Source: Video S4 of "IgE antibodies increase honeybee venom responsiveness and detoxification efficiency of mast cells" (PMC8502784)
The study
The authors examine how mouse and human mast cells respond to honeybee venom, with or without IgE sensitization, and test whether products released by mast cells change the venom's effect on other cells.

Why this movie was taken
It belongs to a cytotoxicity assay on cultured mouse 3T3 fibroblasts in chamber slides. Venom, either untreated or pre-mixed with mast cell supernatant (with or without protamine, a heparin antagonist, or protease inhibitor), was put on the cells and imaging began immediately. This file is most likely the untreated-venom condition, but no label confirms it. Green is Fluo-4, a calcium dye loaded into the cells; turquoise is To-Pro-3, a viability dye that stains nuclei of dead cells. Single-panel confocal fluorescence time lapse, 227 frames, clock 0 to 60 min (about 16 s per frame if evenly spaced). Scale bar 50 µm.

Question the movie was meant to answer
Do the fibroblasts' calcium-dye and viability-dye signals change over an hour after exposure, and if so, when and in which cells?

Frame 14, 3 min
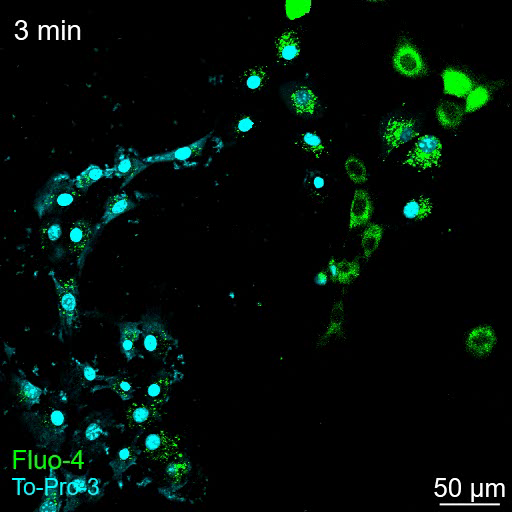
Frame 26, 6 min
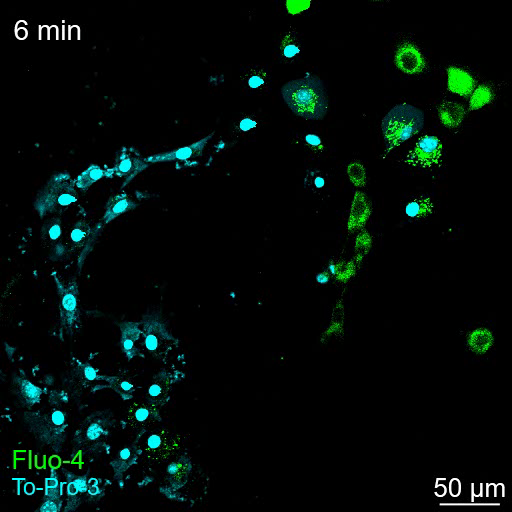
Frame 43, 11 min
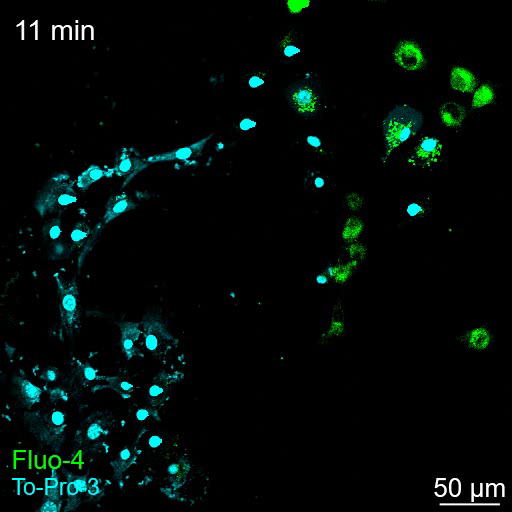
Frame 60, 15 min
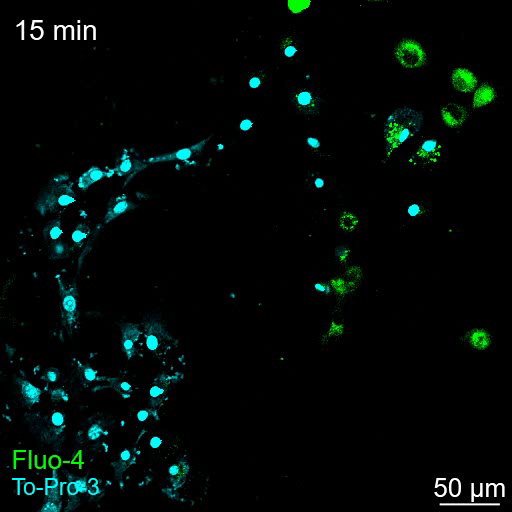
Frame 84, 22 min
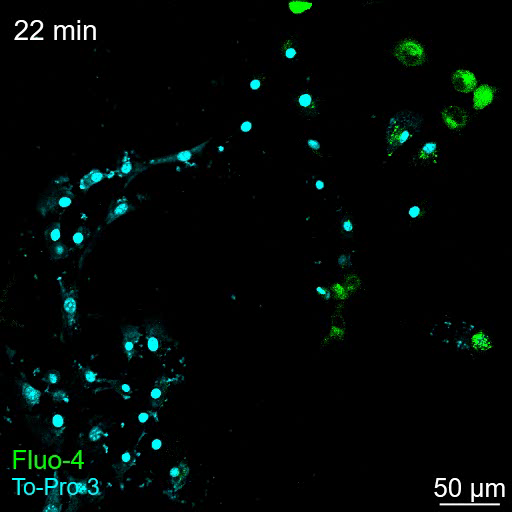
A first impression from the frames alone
Living chain cells are pulled off the substrate and one recoils when its neighbour's membrane opens. The upper two cells shorten slowly, then slide tens of micrometres toward the cluster below between about 10 and 13 min while still excluding To-Pro-3. At about 14 min the second cell loses its diffuse Fluo-4, and the end cell moves back up. The frames show the movement and its timing. Inference: intercellular tension was released when the puller was permeabilized, so adhesion fails before the barrier. The background treats venom only as a lytic agent and does not predict a mechanical phase.

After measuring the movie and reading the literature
Venom-exposed cells let go; one springs back
In one chain of fibroblasts exposed to bee venom, two still-intact cells slid 30-40 micrometres toward the rest of the chain, and the end cell moved about 13 micrometres back in the same frame interval that its neighbour lost its dye; the slide looks like ordinary retraction, and the spring-back is one verified event whose cause is untested.

Limits first. Force, tether, myosin and contact with the glass were not imaged, and no blocking experiment exists in these movies. The one test of generality that could be run was null: around 99 usable permeabilization events in five movies, neighbours showed no net outward motion (p = 0.79). Supplementary PDFs sm14-sm18, with Fig S4, were not opened because the call budget was spent.

What is seen is clear. In a chain of five fibroblasts the upper two slide while excluding To-Pro-3. From frame 40 to 56 the end cell travels 39.7 um and the second 31.4 um, both with a time constant near 105 s. Displacement falls along all five cells to 1.8 um at the lowest, and a dead nucleus at the cluster is dragged. Three of three isolated dead nuclei move at most about 2.5 px, so this is not drift. The pattern fits a tensed chain shortening after its upper end lets go; it does not single out one pulling cell.

Between frames 56 and 57 the second cell's Fluo-4 falls from 81 to 26, and the end cell reverses in the same interval, moving 12.9 um by frame 60. The cells on the other side do not spring away. Release of the second cell's pull against something above is the best reading, at 60%. Against it: both cells had jumped sideways together at frame 55, the end cell itself opens at frame 61, no continuous fibre is visible, and a 16 s interval cannot order dye loss and reversal. A dying contraction of the end cell, or a push, remain possible.

Figure 6A identifies the movie as Video S10, venom with protamine-treated human mast cell supernatant. On close viewing, dye-excluding cells also slide in S8 (one cell) and S11 (two cells, with protease inhibitor). In S9, where venom was neutralized, 0 of 66 tracks passed 12 px in ten frames, against 5 of 51 here whatever the dye state; but the fastest S9 track reached 11.0 px and each condition is one field. This suggests, and does not prove, that active venom is needed.

The parts of the paper read report death kinetics only; its stills show the chain before and after without comment. Retraction of released 3T3 cells over 8-80 s, and contractile rounding with retraction fibres, are known. What remains new is the venom setting and one reversal at a neighbour's opening. This is a well-measured, mostly ordinary retraction. The deciding test is faster imaging with a membrane dye, with and without myosin inhibition.

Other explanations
For the recoil: (a) c1's own dying contraction or coincidence: c1 permeabilizes at f61 and both cells had jumped sideways at f55; against it, the reversal falls in the c2-loss frame. 20%. (b) c2's rupture pushes c1: spacing had been constant at about 24 px for f52-56; against it, c1 moves on for 3 frames after c2 has collapsed and c3/c4 are not pushed away. 15%. (c) drift, flow or focus: c1 dims at f41-45, so z motion is likely, but isolated nuclei stay nearly still. 5%.
For the slide: drift or flow under 3%. Mast cell proteases as the cause about 10%: S11 with protease inhibitor also slides (2 cells), and S9 with untreated active supernatant has 0 of 66 tracks over 12 px; one field each, so not excluded. Light damage is not excluded either: no opened movie lacks venom, though S9, imaged over the same hour, shows no slide above the cut-off.

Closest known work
PMC4157833 (opened), nearest: NIH 3T3 cells released with trypsin retract with sigmoidal kinetics and time constants of 8-80 s that depend on contractility. Same: fibroblast retraction after adhesion loss, similar time scale. Differs: trypsin, spread area, no neighbour lysis.
PMC10165398 (opened): HeLa cells partly released with Accutase round up through ROCK/actomyosin and leave retraction fibres. Differs: no venom, no neighbour lysis.
Left as new: the venom setting, the connected chain, and one reversal at a neighbour's permeabilization.
Not opened, search hits only: PMC10366990 (laser-cut recoil as a tension readout), PMC3849866 (bee venom contracts rat aorta), PMC5596576 (melittin lytic death).

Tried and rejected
Pooled recoil test: 186 events found, 99 usable. Mean outward motion -0.12 px after vs -0.23 before, p = 0.79. Outward >2 px in 20 of 99 after vs 8 before; inward >2 px in 18 vs 9. The known event scores +4.0 vs -1.2, so the test can see it, but dye loss itself disturbs the flow. The other 19 outward events, including two in the main movie (f105, f170), were not inspected singly, so neither 'only once' nor 'several' is claimed.
S8 survivor sliding away from a neighbour that lost dye at f124-126: mostly f130-139, delayed, not counted as recoil. S11 chain: the tracker merges the two cells from about f140, no time constant. S8 track at (414,288) fades, not used. The two fastest S7 tracks are To-Pro-3 positive, not used. S9: slow shape change and one cell splitting in two, without death, so shape change alone is not a venom effect. Fibre above c1: none resolved. Footprint overlay inconclusive.

